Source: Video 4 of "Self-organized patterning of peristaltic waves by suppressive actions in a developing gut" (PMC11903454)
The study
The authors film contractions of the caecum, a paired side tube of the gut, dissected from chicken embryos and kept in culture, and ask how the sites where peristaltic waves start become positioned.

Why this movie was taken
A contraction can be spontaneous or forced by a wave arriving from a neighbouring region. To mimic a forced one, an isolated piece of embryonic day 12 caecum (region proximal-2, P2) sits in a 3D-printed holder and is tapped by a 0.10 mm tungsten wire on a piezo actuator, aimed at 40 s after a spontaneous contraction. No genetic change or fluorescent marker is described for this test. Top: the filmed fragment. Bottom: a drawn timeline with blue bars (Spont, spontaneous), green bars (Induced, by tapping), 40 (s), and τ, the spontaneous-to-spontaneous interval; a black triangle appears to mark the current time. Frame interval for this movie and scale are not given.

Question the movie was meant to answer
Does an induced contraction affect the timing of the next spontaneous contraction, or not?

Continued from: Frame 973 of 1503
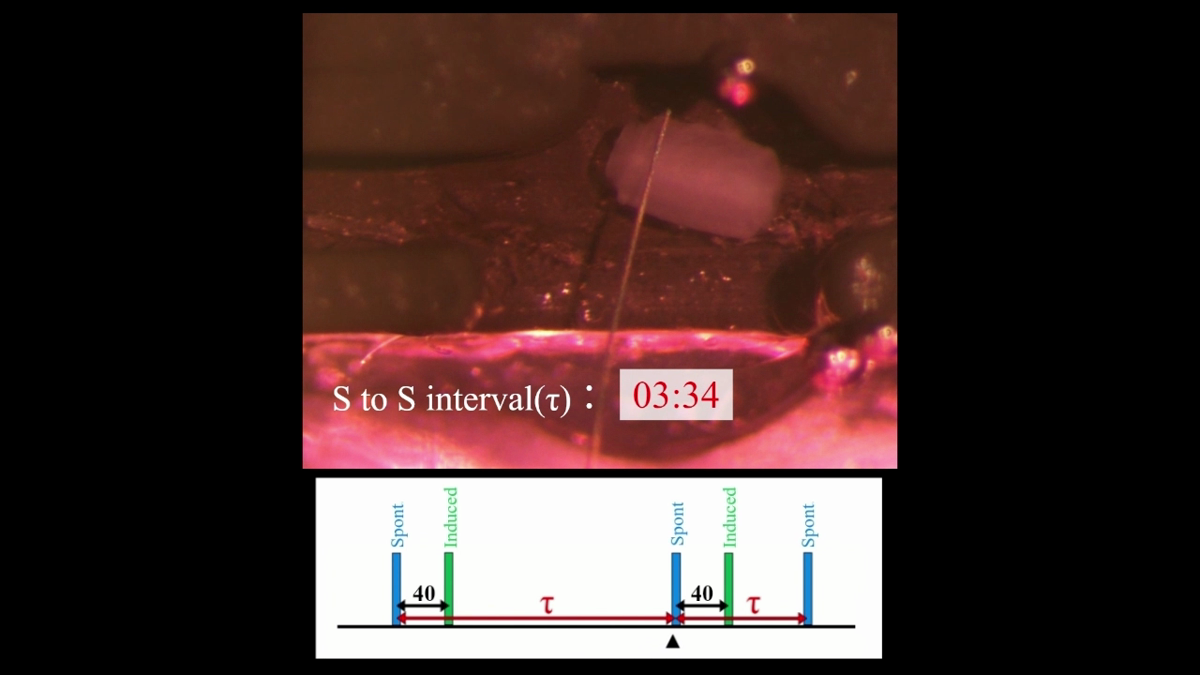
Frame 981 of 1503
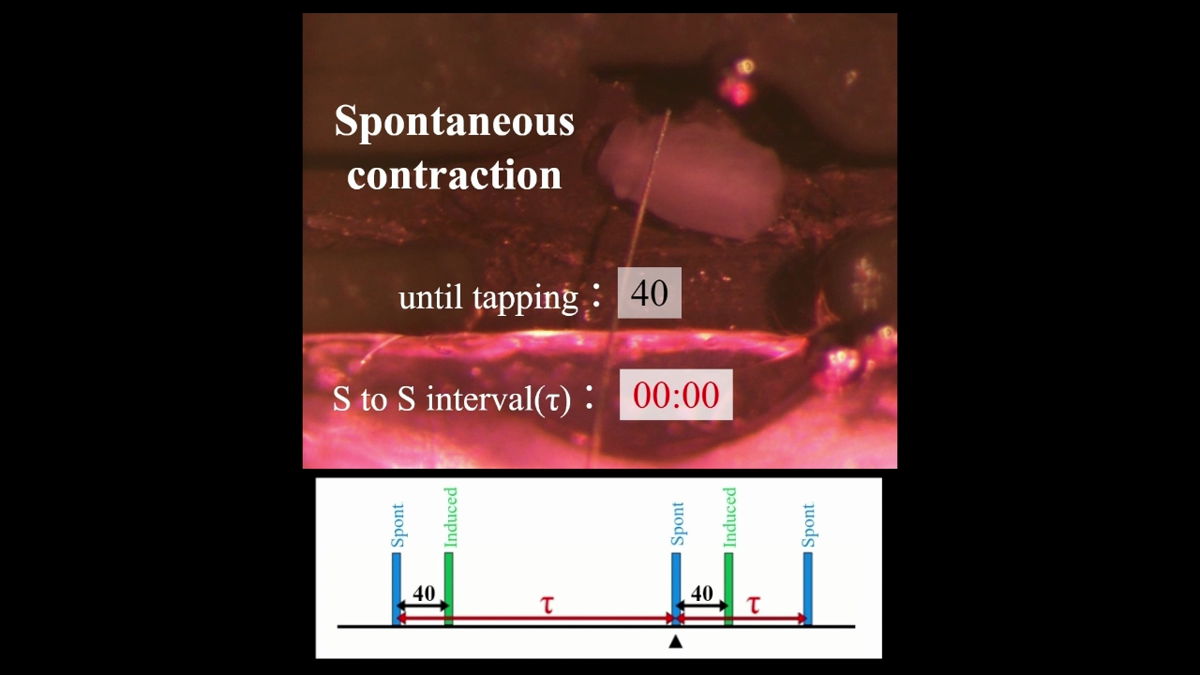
The P2 fragment begins its second spontaneous contraction, ending the first τ at about 217 s, roughly 177 s after the tap. The cut end near the wire holds until about 215 s, starts to edge outward at 216 s, and is clearly extended about a second later, when the authors' clock resets. The part next to it narrows at the same time, by about 5%, while the middle, the far part and the far end have not yet changed and the wire stays still. A local squeeze therefore starts without a poke. A quick onset after long stillness fits pacemaking cells crossing a threshold and recruiting coupled circular muscle, probably through a calcium rise.

The earlier spontaneous contraction also began with narrowing at this end, so the site is probably the most excitable part of the piece, and not merely an end that is freer to move. In earlier work, most one-way waves in the caecum at this age ran from proximal to distal (PMC8874353); this may be the proximal end, but the piece's orientation is not given.

The tap did not prevent a later spontaneous contraction, but whether it delayed this one remains unknown. The second tap is due in 40 s.

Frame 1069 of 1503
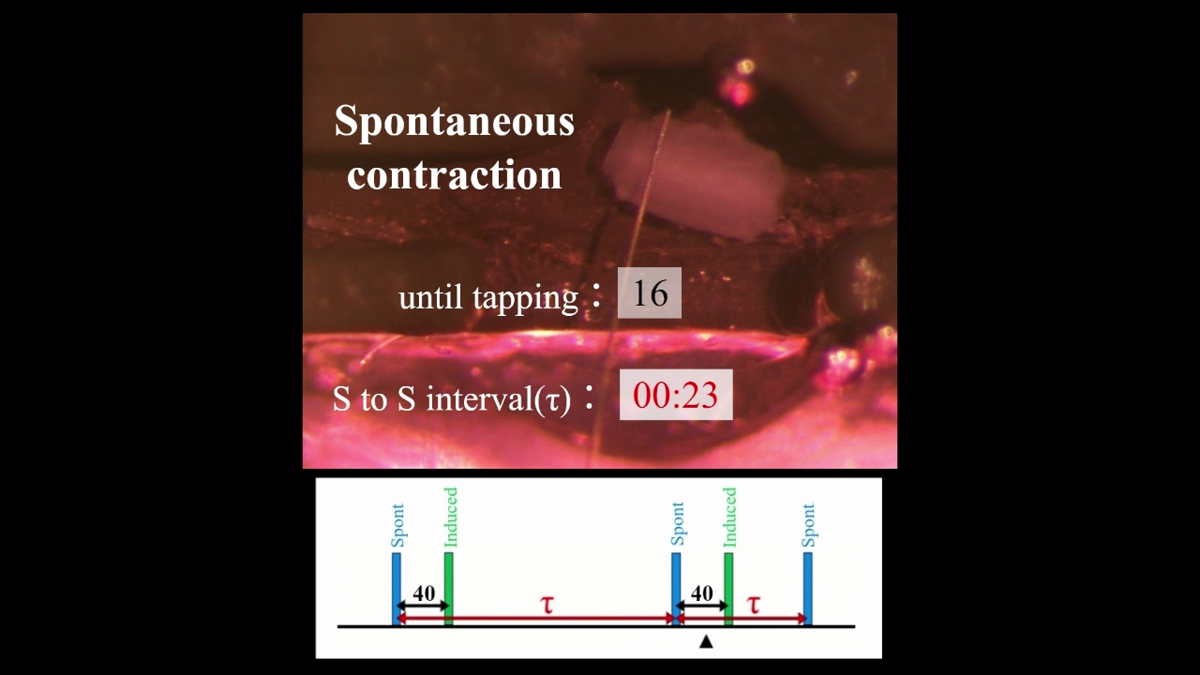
The P2 fragment completes its second spontaneous contraction and is mostly relaxed again well before the next tap. A ring of constriction crosses the piece from the end near the wire to the far end: it narrows the near part by about 9% at 2 s, the middle by about 8% at 3-4 s and the far part by about 7% at 5-7 s. The far end is drawn in slightly at first and pushed out from about 3.5 s, and the tube is longest, by about 16%, at 4-6 s. The near end has recoiled halfway by 7-8 s and nearly settled by about 15 s; the far end recovers more slowly and is still clearly extended at 23 s. The authors' contraction label outlasts the ring.

The ring's direction and its crossing time of several seconds resemble those of the first spontaneous contraction and of the induced one. The tap therefore probably recruits the same coupled muscle network that the tissue's own pacemaking activity uses, with calcium rising and then being cleared.

With the wire still and 16 s left, the second tap should meet muscle between contractions but not fully relaxed, and recovery of excitability cannot be seen.

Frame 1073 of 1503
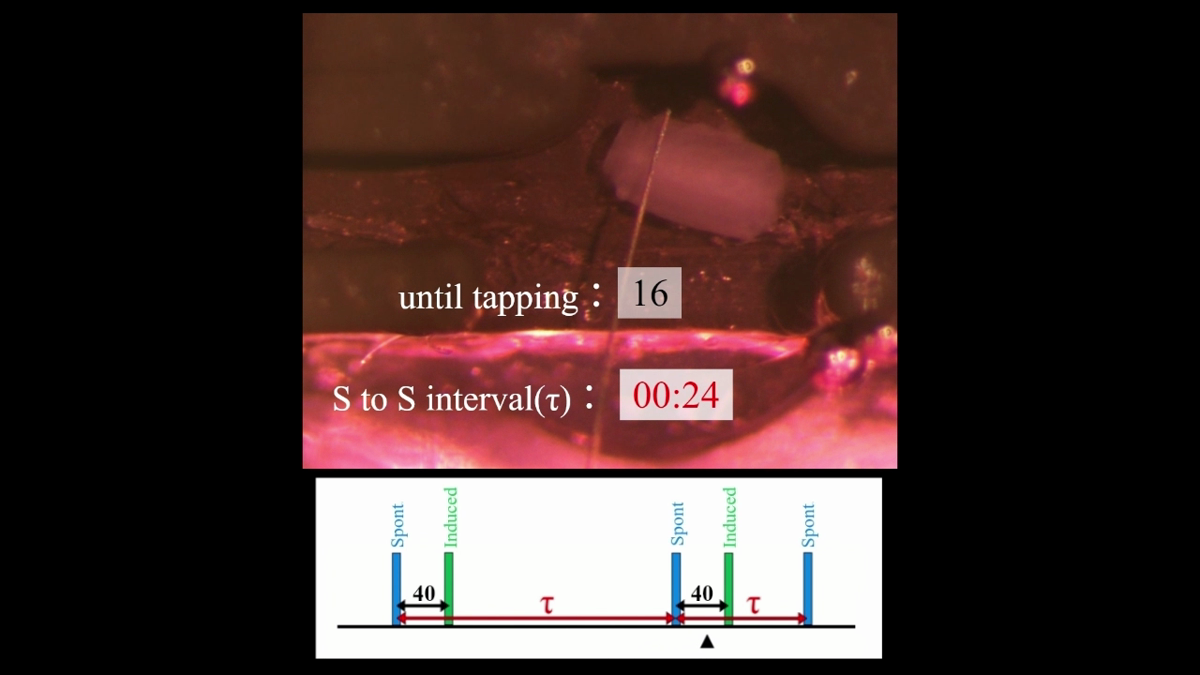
The P2 fragment does not visibly change between 23 and 24 s: the end near the wire stays drawn in, the far end keeps its slight residual extension, and the wire is still. Only the authors' contraction label disappears. Because that label was gone by 10 s after the first spontaneous contraction, its longer stay here should not be read as a longer muscle contraction; the tissue's own recoil is the better guide.

The circular muscle has therefore finished most of its relaxation, and any remaining change is too slow to show in one second. The lingering extension at the far end could be a little residual tone or slow viscoelastic recovery of the mesenchyme and epithelium. Ion channels and calcium stores are probably still recovering ahead of the second tap, about 16 s away, but a still outline cannot show how excitable the tissue is.

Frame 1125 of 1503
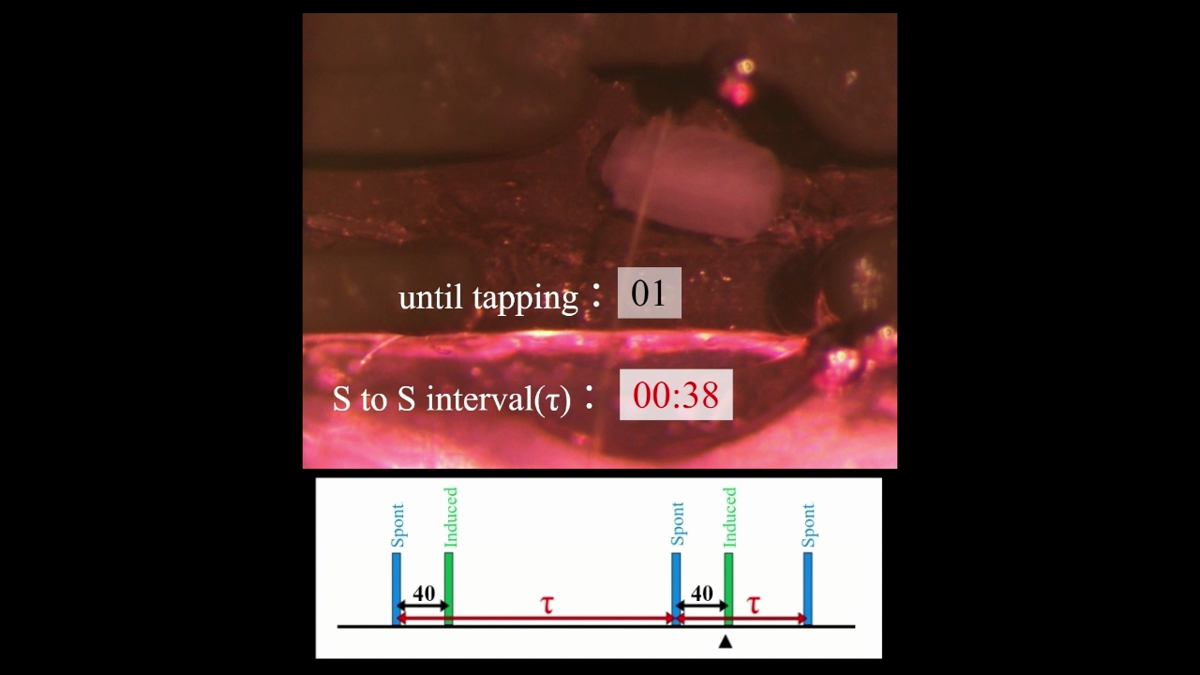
The P2 fragment goes on relaxing slowly through the remaining wait, then appears to meet the start of the second tap. From 24 to 36 s no extra contraction appears; the near end holds while the far end creeps in by about 1% of the tube's length, losing part of its residual extension, as before the first tap.

By 38 s the wire is faint and blurred, and the fragment looks rounder and smoother: the tissue beside the wire widens slightly and the angular far end is blunted and drawn in. The change is abrupt after a long stillness, and the same pairing occurred at the first tap, so the poke itself causes it: the wire probably presses or tilts the tissue, perhaps with some refocusing.

It is not yet a contraction, because the tube has widened rather than narrowed and has not lengthened. Stretch-sensitive channels may be opening, but the first response took about 3 s to become visible.

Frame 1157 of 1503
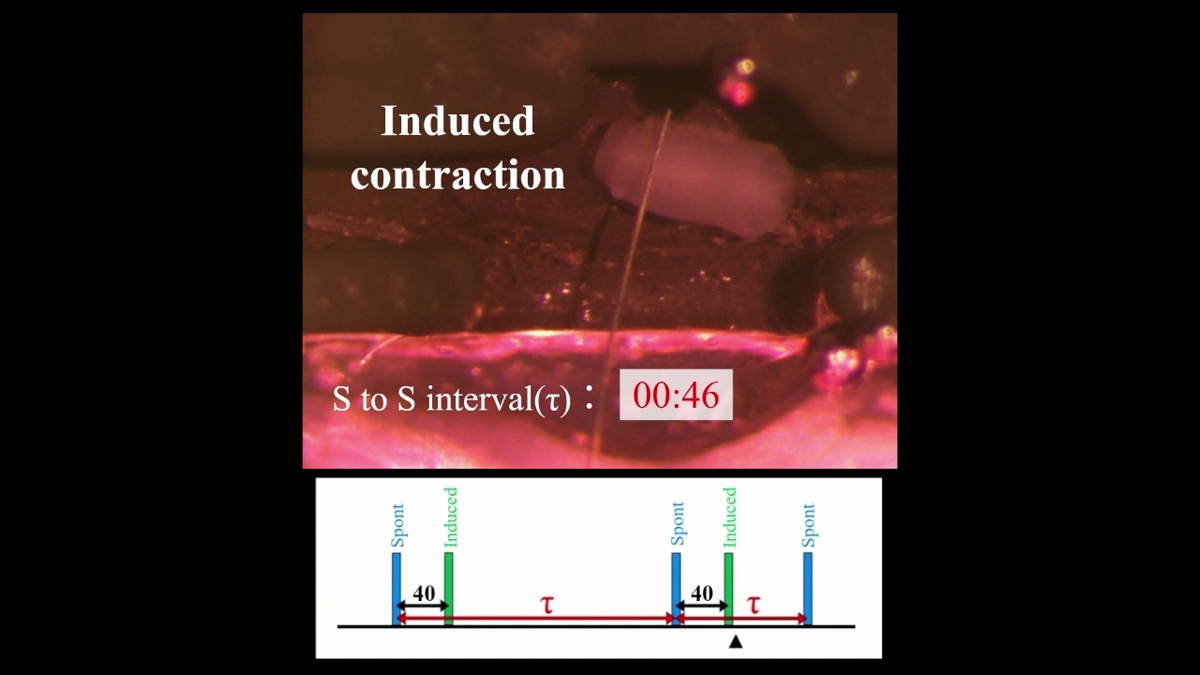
The second tap sets off another travelling contraction, so the P2 fragment can again respond about 40 s after contracting spontaneously. The wire all but vanishes from focus at 39-40 s and is sharp again by 41 s, when the tissue beside it is still widened by the poke despite the authors' contraction label. The end near the wire pushes out by 42 s, again about 3 s after the wire first moved. A ring of constriction then narrows the near and middle parts by about 5-7% at 45 s and moves into the far part at 46-47 s, pushing the far end out from about 45 s. This is active squeezing by circular muscle, not denting by the poke.

The delay probably covers stretch-sensitive calcium entry, recruitment of coupled smooth muscle and slow myosin activation. A near-to-far ring has now crossed the piece in both spontaneous and both induced contractions, so its direction probably reflects the piece's own excitability and cannot show that activity began at the wire.

The tap conditions now match the first round. If the timeline is to scale, the next spontaneous contraction is only about 55 s away, against the 177 s wait after the first tap.

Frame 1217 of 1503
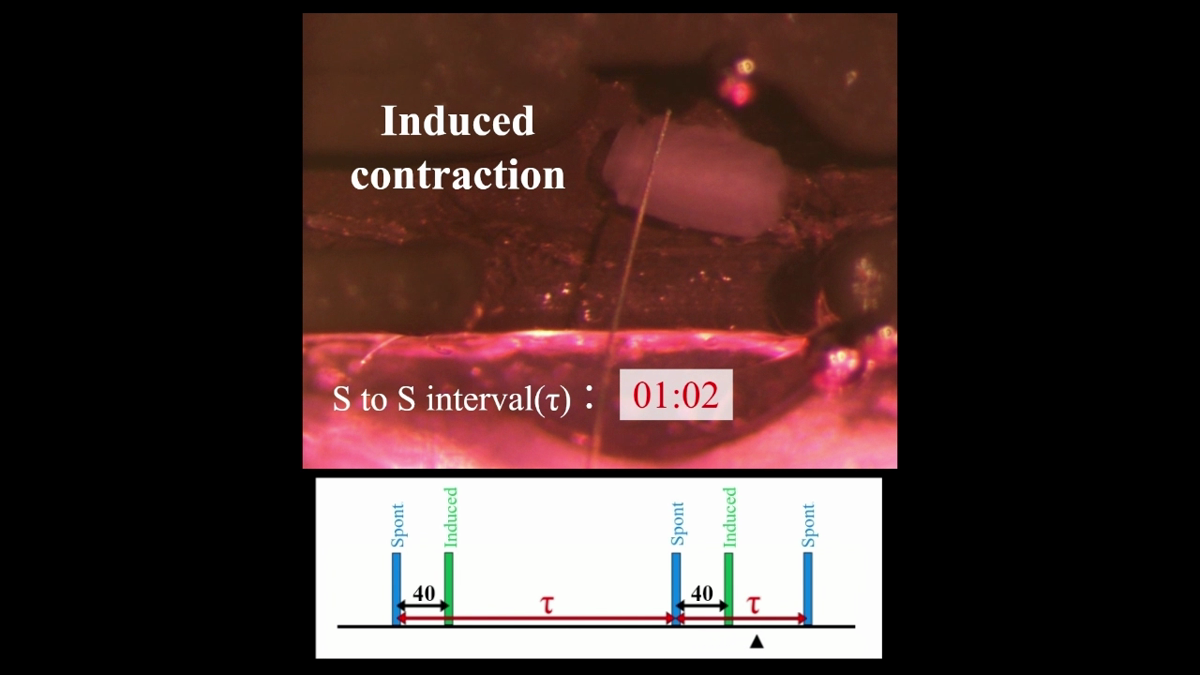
The P2 fragment relaxes from its second induced contraction in much the same way as from its first. The end near the wire is already drawing back at 50 s, while the far end stays extended. The far end then retracts by about 54 s, and most of the recoil is over by 58 s. From then to 62 s the tube stays shorter and blunter, with the wire still, so the authors' contraction label again outlasts the visible movement.

Smooth muscle cells are presumably clearing calcium and dephosphorylating myosin, with the elastic mesenchyme and epithelium helping to restore the shape. The similar timing after both taps suggests that the muscle's response is repeatable and not obviously fatigued.

That sharpens the comparison: two taps at the same delay have produced similar contractions, yet the timeline puts the next spontaneous one only about 40 s ahead. If it comes then, a visible difference in the induced contraction would not readily explain the unequal waits, although pacemaking activity cannot be seen in the outline.

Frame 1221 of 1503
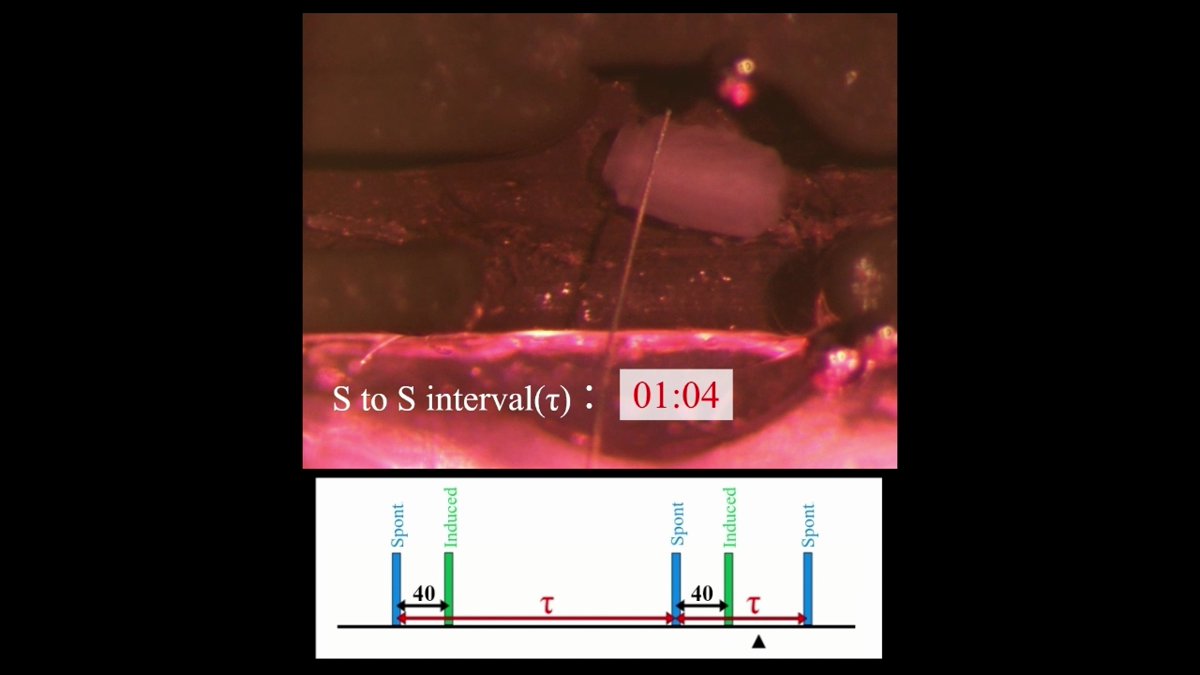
The P2 fragment stays relaxed between 62 and 64 s: both cut ends hold their positions and the wire is still. Only the authors' contraction label disappears, several seconds after most of the visible recoil was over, so it does not mark a sudden end to muscle activity.

The circular muscle looked equally quiet 64 s into the first round, yet the piece then waited about 150 s more before contracting by itself. If the timeline is right, this time it will wait only about 40 s. The resting outline therefore gives no hint of how close the tissue is to its next contraction. Any difference probably lies in the pacemaking cells, for example in membrane potential, calcium-store filling or how readily they recruit coupled muscle, none of which is imaged. Whether the tap influences that state remains open until the next spontaneous contraction is seen.

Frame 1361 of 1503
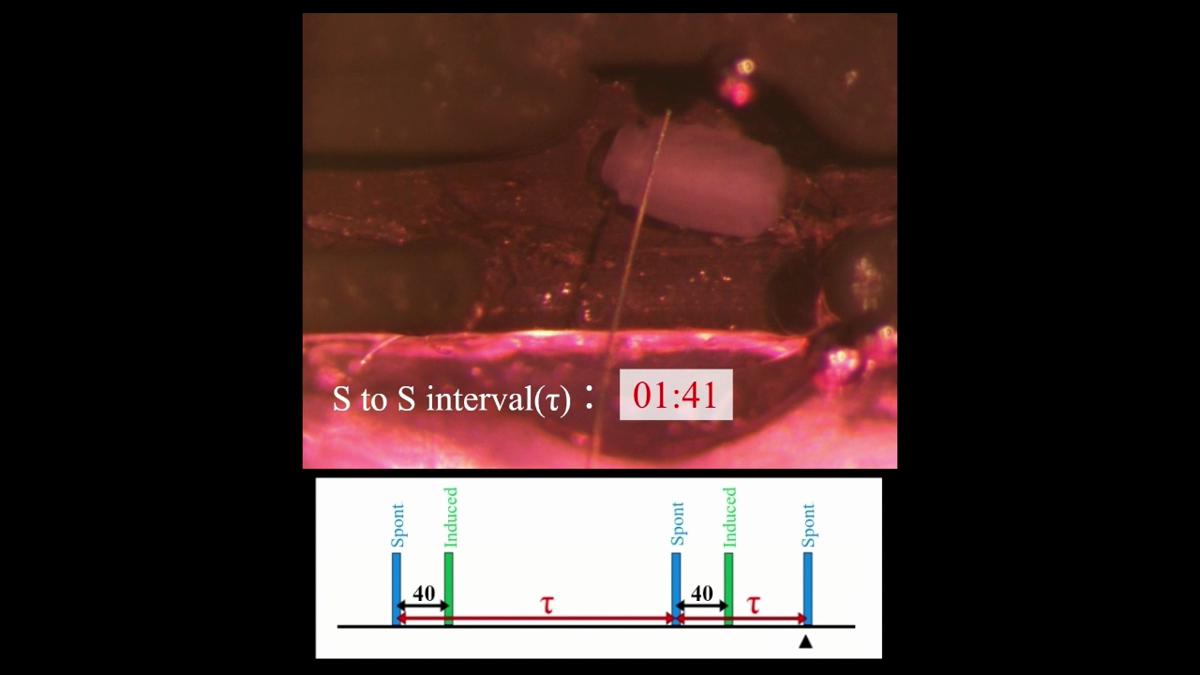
The P2 fragment keeps settling from 64 to 101 s and then stands at the very start of a spontaneous contraction. Both cut ends creep inward and the tube shortens by about 3%, the slow tail of relaxation, with the wire still and no contraction on the way. Only at the last moment, with the marker at the last spontaneous bar, does the end near the wire begin to push out and narrow, barely beyond flicker. As before the second one, the muscle shows no gradual tightening beforehand, which fits pacemaking activity that stays hidden until it crosses threshold and recruits coupled smooth muscle.

If this develops into a full contraction, the second τ will be little more than 100 s, against about 217 s for the first, and the wait after the tap about 60 s against 177 s. Similar taps would then have been followed by very different silences, which argues against a reset to one fixed period. It would not prove an untouched clock either: the first τ is roughly twice the second, so one cycle may have been skipped, or the rhythm may simply be irregular.

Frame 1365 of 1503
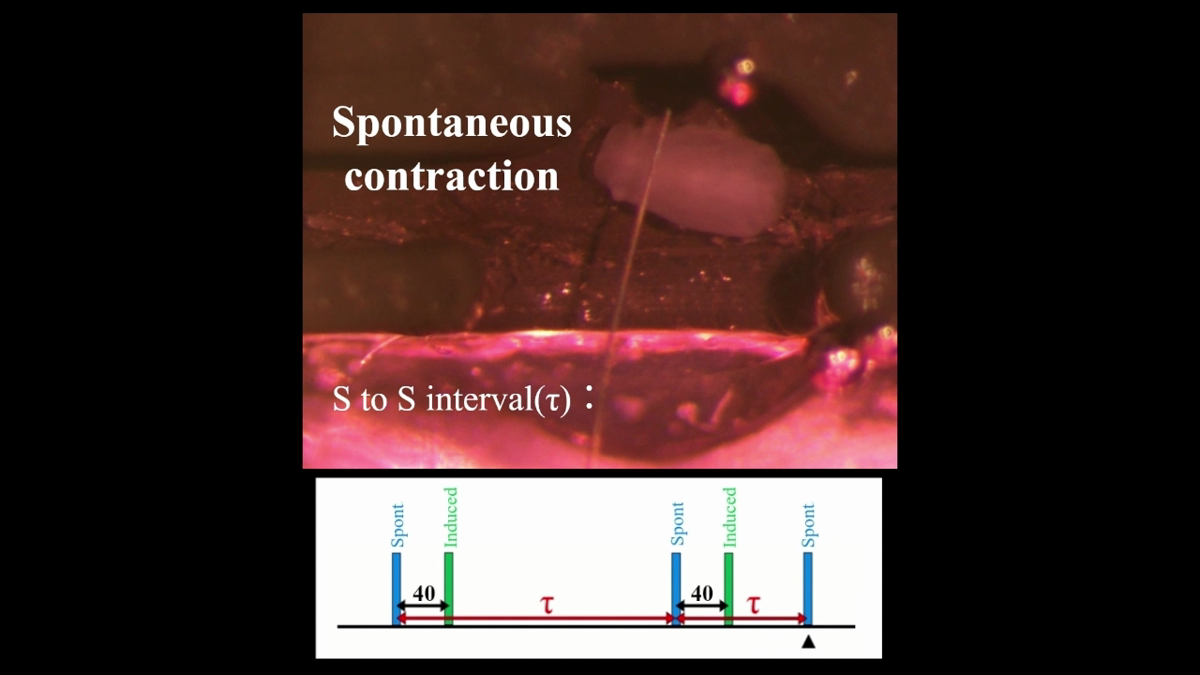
The P2 fragment begins its third spontaneous contraction, closing the second τ at about 101 s, roughly 62 s after the tap. The cut end near the wire is pushing outward as the authors' label appears and is clearly extended about a second later, and the part next to it narrows, while the middle, the far part and the far end have hardly changed. The wire stays still, so the trigger is probably internal: pacemaking cells crossing threshold and recruiting coupled circular muscle. This near-end start matches the earlier contractions.

The central comparison is now complete. Similar contractions forced about 40 s into the cycle were followed by spontaneous ones after about 177 s and then 62 s, so the induced contraction did not restart a clock of fixed period. Pacemaking that ignores the forced contraction and has naturally variable cycles would give this, but so would a variable rhythm that the tap delays or resets, or a skipped cycle in the first round. Two intervals without an untapped control from this piece cannot choose between them.

